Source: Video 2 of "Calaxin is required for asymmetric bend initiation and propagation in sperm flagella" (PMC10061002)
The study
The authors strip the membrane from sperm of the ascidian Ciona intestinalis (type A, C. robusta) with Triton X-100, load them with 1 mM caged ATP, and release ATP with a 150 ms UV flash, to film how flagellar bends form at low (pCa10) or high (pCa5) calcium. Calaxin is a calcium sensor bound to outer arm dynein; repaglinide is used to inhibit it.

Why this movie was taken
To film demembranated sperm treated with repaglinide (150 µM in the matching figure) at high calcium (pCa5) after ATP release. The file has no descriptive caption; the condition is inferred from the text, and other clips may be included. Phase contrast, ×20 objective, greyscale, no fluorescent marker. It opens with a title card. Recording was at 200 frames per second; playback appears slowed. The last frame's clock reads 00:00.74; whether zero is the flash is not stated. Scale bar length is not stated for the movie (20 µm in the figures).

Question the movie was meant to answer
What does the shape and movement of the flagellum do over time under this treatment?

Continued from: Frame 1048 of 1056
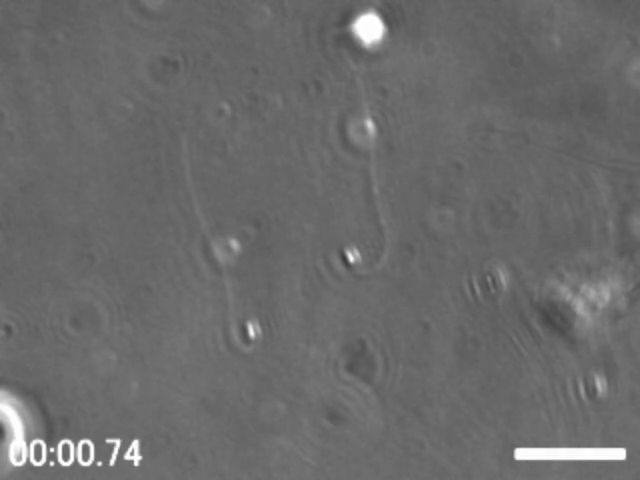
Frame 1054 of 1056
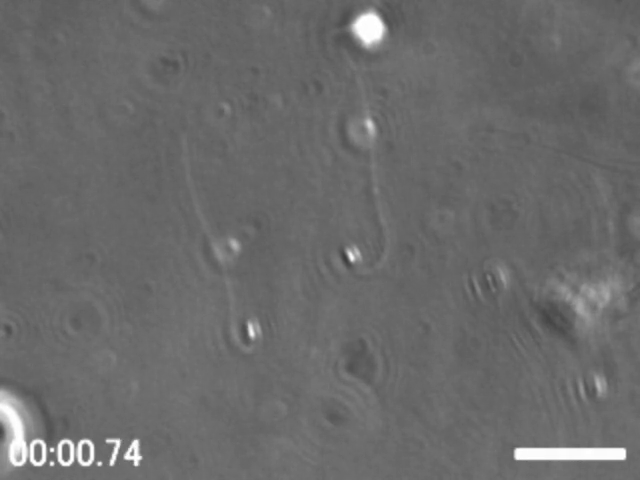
Both axonemes stay arrested in high calcium: over this last 10 ms or so, with the clock still at 0.74 s, each keeps its hook just behind the head, and neither the heads nor the shafts move by more than the image noise. An axoneme beating 10 to 11 times per second would cover only about a tenth of a cycle in this time. Even so, at the speeds seen at pCa10, a travelling bend would have moved about 3 to 5 µm, and none does.

This short step therefore agrees with the arrest but adds little to it, and it cannot tell dyneins still pulling against elastic resistance from axonemes locked again by loss of ATP. The clip ends without either sperm recovering a beat, about 0.45 s after the flash ended, so whether the arrest is permanent or could be reversed by lowering calcium or removing repaglinide remains untested.

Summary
Dynein arms slide doublet microtubules, anchorage at the base turns sliding into bending, and switching sides makes bends travel. Both clips show repaglinide-treated, demembranated sperm.

At pCa10, the axonemes kept their resting arcs until well into the UV flash (0.14 to 0.29 s), probably in ATP-starved rigor. Bending began near 0.24 s and was clear by 0.26 s. The first basal bend peaked near 0.33 s in the central sperm and reached its distal part by about 0.40 s. Alternating bends then propagated to the clip's end at 0.75 s, at 10 to 11 beats per second and about 340 µm/s in the central sperm, and both sperm had moved a net 23 to 26 µm head-first.

At pCa5, the baseline was again still; bending began near 0.21 s and was clear by 0.24 s. One basal bend per axoneme closed into a hook by about 0.37 to 0.40 s. The hooks stayed behind the heads to 0.74 s with only slight creep, probably because one-sided dynein pull met elastic resistance.

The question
With repaglinide at high calcium, the flagellum starts sliding and builds a strong basal bend, but that bend neither travels nor reverses; the shaft straightens and beating never begins (frames 778 to 1054). At low calcium, the treated axonemes propagate alternating, only mildly biased bends and swim (frames 265 to 541), so the drug does not simply disable dynein.

The movie answers clearly what the flagellum does, but only partly why. This movie has no untreated pCa5 sperm, but the paper's companion clip does: with DMSO alone, similar basal bends travel to the distal flagellum and are replaced about ten times per second. High calcium alone therefore does not cause the arrest, which fits calaxin being needed to propagate asymmetric bends, as earlier Ciona work with repaglinide proposed (PMC4415241). However, only two sperm per condition are followed closely; two blurred pCa5 sperm also stop. Bright bodies overlap both pCa5 shafts, though the shafts sweep across them. Late ATP depletion could also hold the final shape, and off-target drug effects remain possible.

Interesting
First, bending starts sooner after the UV label at pCa5 (about 0.06 s) than at pCa10 (0.09 to 0.10 s), and the DMSO clips hint at the same difference. Calcium may ease release from rigor or bias early sliding, or ATP release may have differed between preparations. Confidence is low to moderate; matched flash energies over many sperm would test it.

Second, the pCa5 hooks curl in opposite senses when followed from head to tip. One sperm may lie flipped over, or pre-existing shape may choose the side: the central hook enlarged a resting basal curve, whereas the neighbour's was new. Confidence is low; three-dimensional imaging of many sperm, with axoneme orientation marked, could separate these.

Third, the shaft beyond each hook becomes nearly straight. Sliding may have shifted doublets uniformly there while curvature stayed at the base, or distal dyneins may be inactive. Confidence is moderate for the shape, low for the cause. Beads on exposed doublets, or local ATP release at the distal shaft, could distinguish the two.

